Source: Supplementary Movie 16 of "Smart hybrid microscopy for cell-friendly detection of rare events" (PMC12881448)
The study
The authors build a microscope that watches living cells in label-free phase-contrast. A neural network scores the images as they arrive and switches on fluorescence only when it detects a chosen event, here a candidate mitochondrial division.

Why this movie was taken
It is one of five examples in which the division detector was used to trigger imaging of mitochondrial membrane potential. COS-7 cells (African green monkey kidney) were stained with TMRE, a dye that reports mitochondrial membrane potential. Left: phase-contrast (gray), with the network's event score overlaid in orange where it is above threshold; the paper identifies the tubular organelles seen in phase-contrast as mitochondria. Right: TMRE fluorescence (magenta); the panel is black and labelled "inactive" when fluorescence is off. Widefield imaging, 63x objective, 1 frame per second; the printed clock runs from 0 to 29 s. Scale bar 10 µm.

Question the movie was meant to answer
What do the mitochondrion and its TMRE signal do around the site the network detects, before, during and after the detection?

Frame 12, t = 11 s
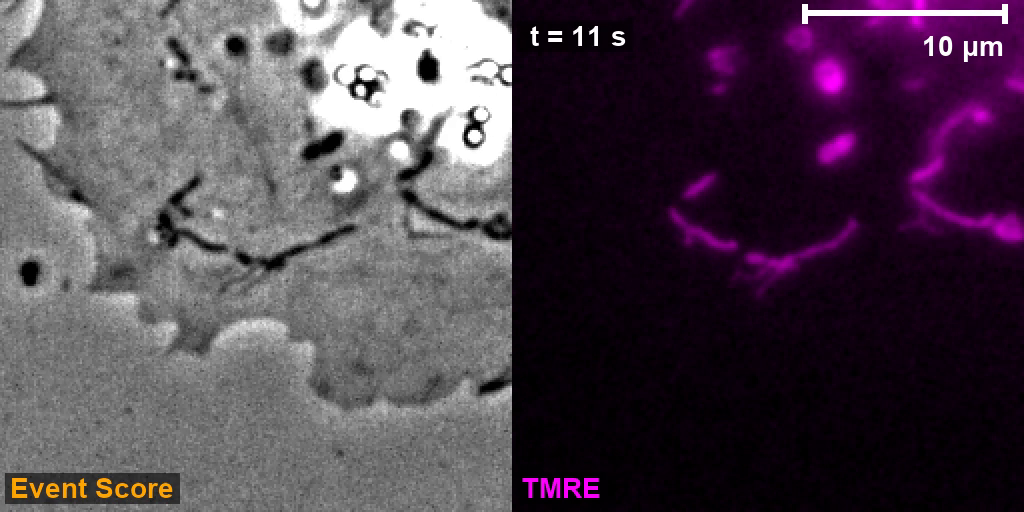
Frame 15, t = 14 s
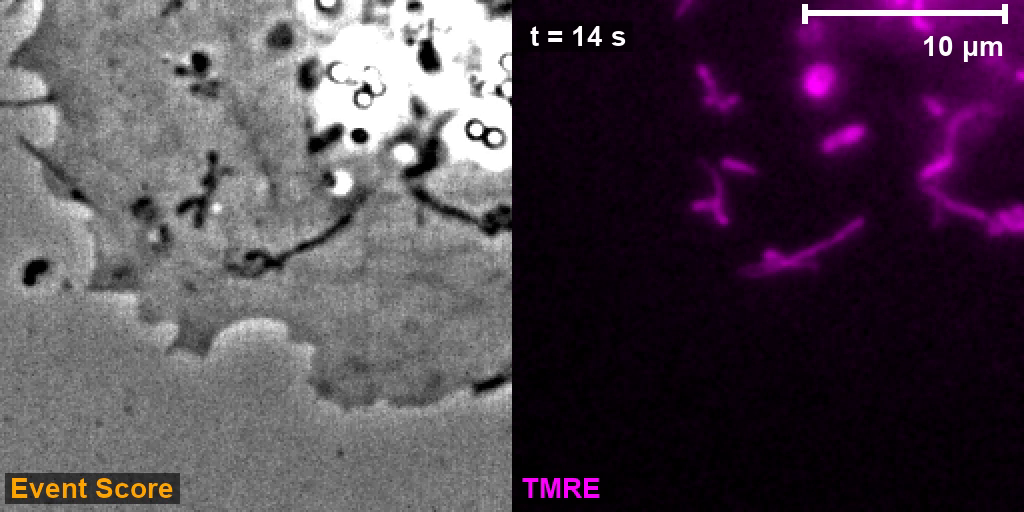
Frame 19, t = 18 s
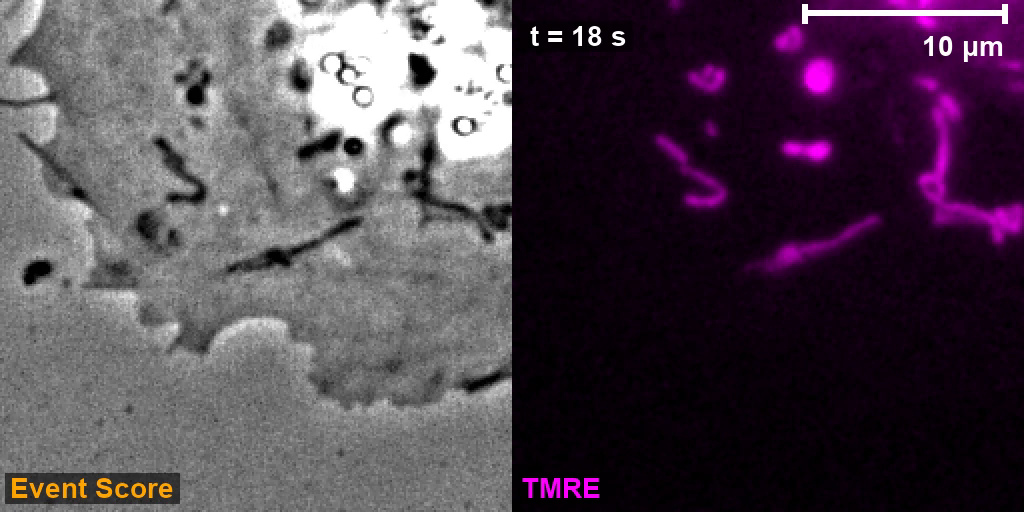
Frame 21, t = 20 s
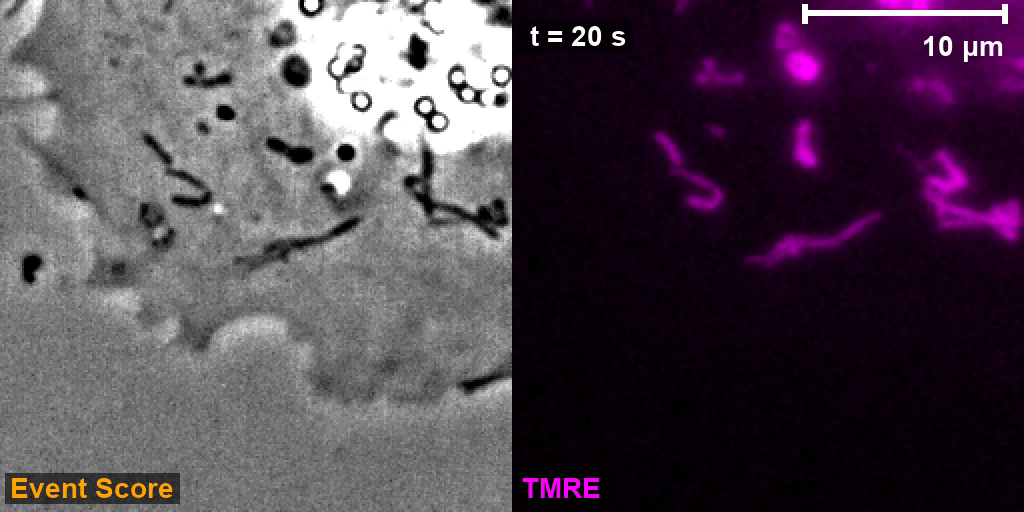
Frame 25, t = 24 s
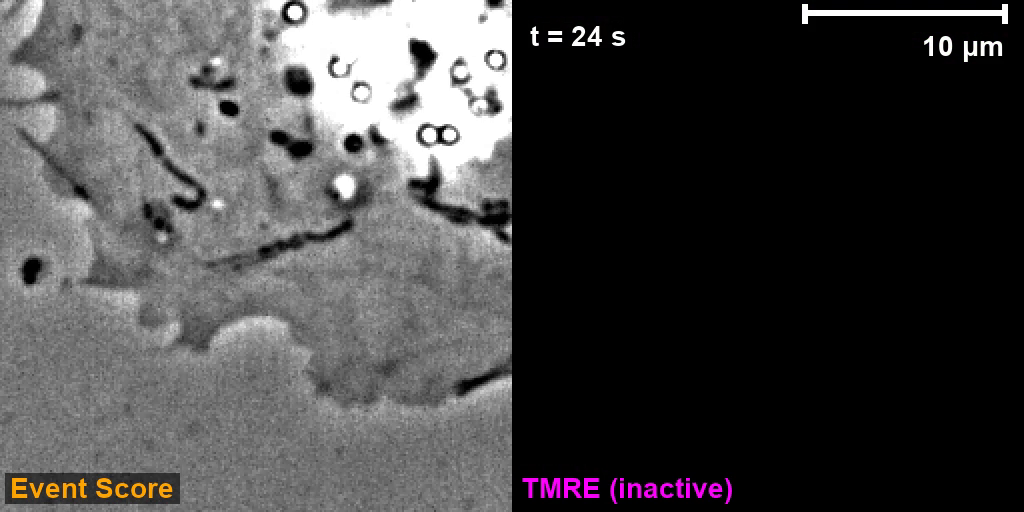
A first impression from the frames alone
TMRE-positive rod becomes a dumbbell just after a dye-free round body touches its end, and the waist then holds for about 10 s without a cut or a score. Seen: the notes do not describe this rod. It is a plain rod in phase-contrast and TMRE from 10 s. A compact dark round body without clear TMRE comes out of the cell body (10-13 s), meets the rod's end at about 15-16 s, overlaps or abuts it until about 18 s, and is clearly apart by 19 s. From 18-19 s the rod has two lobes with a waist in both channels, and the two-lobed shape is still there at 29 s in phase-contrast. Established: in other work late endosome/lysosome contacts can mark mitochondrial constriction and fission sites. Inference: the contact may have started, positioned or mechanically imposed a constriction that then stalled. The rod could equally have folded, or be two mitochondria end to end.

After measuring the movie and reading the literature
Mitochondrial waist near a vesicle, cause unresolved
One short mitochondrion is more steadily two-lobed after a round body passes its end, but a weak waist already shows in both image channels in two of six earlier time points, so one unlabelled encounter cannot show that the contact made it.

First, what cannot be tested here: there is no ER, DRP1 or lysosome label, no z-stack, and only one encounter. Cause and mechanism are therefore untested.

What is seen is one short TMRE-positive mitochondrion, 2.1-2.65 µm long. A round body with no detectable TMRE once clear of the haze approaches its right end, overlaps it in frames 17-18 and is away by frame 20. The network gives no score on the rod.

The two channels are drawn nearly one frame apart: TMRE of frame n fits phase of frame n+1 best here and in four of four other TMRE movies. With that correction, the TMRE valley between the lobes is 0.90 or lower in 1 of 6 time points before contact and in 6 of 6 after it, with intermediate values around contact. The lobe nearest the body is also wider relative to the far one afterwards. This supports the first reader's timing more than my first draft allowed.

The rod was nevertheless not simply plain beforehand. Phase shows a waist in 3 of 6 frames before contact, in two of them with a gap of about 0.5 µm. The bright halo is strongest at the rod's right end in those frames and may carve part of this. Halo-free TMRE agrees for two of the three, weakly (0.89 and 0.91), and disagrees for the third. So a weak, fluctuating waist before contact is supported in 2 of 6 time points. The contact is at the rod's end, roughly 1 µm from the waist.

Focus is not a sufficient explanation. Blurring later frames makes the valley shallower (0.89-0.96 at sigma 3 px), but does not fully remove it, and the rod's edge sharpness does not rise after contact. Bending or turning in depth remains possible.

Persistence is seen in both channels to 23 s and in phase to 29 s. The rod shortens to 2.07 µm and the waist ratio rises at the middle threshold (rho 0.81), but not at the darkest one, so fading depends on threshold. No division occurs within the film; whether one stalled is unknown.

The paper does not describe this rod, and Supplementary Fig. 9d crops it away. It does note reversible constrictions. The nearest labelled study finds lysosomes mostly arriving after ER contact and Drp1, with few contacts ending in fission. I read this as a pre-existing waist that became steadier near a vesicle encounter, cause unresolved (about 55%), with a contact-linked rearrangement at about 20%.

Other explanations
1) Contact, or the push and release with it, deepened or rearranged an existing waist: about 20%. For: timing and near-lobe widening in TMRE. Against: 2 of 6 earlier frames already waisted; contact at the end, about 1 µm from the waist; the fast move at frames 19-20 coincides.
2) Contact started or positioned a constriction that stalled (first reader): about 7%. For: same timing. Against: earlier waist, distance from contact, no marker. 'Stalled division' is untested.
3) Bent rod turning in depth, or two mitochondria end to end: about 18%. For: the TMRE shape bends in frame 21, projected length changes, and the darkest phase mask splits in frames 22 and 30. Against: the lobes travel together for 19 s and stay joined at ordinary thresholds. No z-stack.
Halo and focus probably change the apparent depth under any of these, but cannot be the whole account, since TMRE is halo-free and sharpness does not rise.

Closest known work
Nearest: PMC8429648 (opened). Lysosomes arrive at mitochondrial division sites, with the ER first in about 91% and mostly after Drp1; 3 of 100 three-way contacts led to fission. Same: a vesicle meets a mitochondrion that can already be constricted, usually without division. Differs: labelled, at the constriction; here unlabelled and at the rod's end.
PMC10998583 (opened): in COS-7, pulled mitochondria form thin tubules that often retract. Same: movement, shape change, retraction. Differs: long tubules.
PMC13627768 (opened): reversible pearling about 1 µm apart; warns that shape alone does not classify.
PMC12881448 (source, opened): reversible constrictions in general.
PMC12215465 (abstract only): stable non-dividing constrictions in yeast.
Left as new: only this single unlabelled example, with an end contact and a steadier mid-waist afterwards.

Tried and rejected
My earlier claim that the waist was no deeper after contact is withdrawn: it holds in phase (p=0.96) but not in TMRE. My claim that halo trimming explains the larger near lobe is narrowed, since TMRE shows it too. My claim that better focus explains the onset is downgraded. The earlier TMRE value of 0.93 (frame 16) was listed as pre-contact, but with the lag it matches phase frame 17, during overlap. Rod TMRE reaches 255 in frames 19-20, so valleys there could be slightly understated. Phase clips to black, hence five thresholds. Dumbbell counts in Movies 6 and 13 include ridges and round bodies and are not used. The lag test on Movie 5 is uninformative. Literature searches: checks.

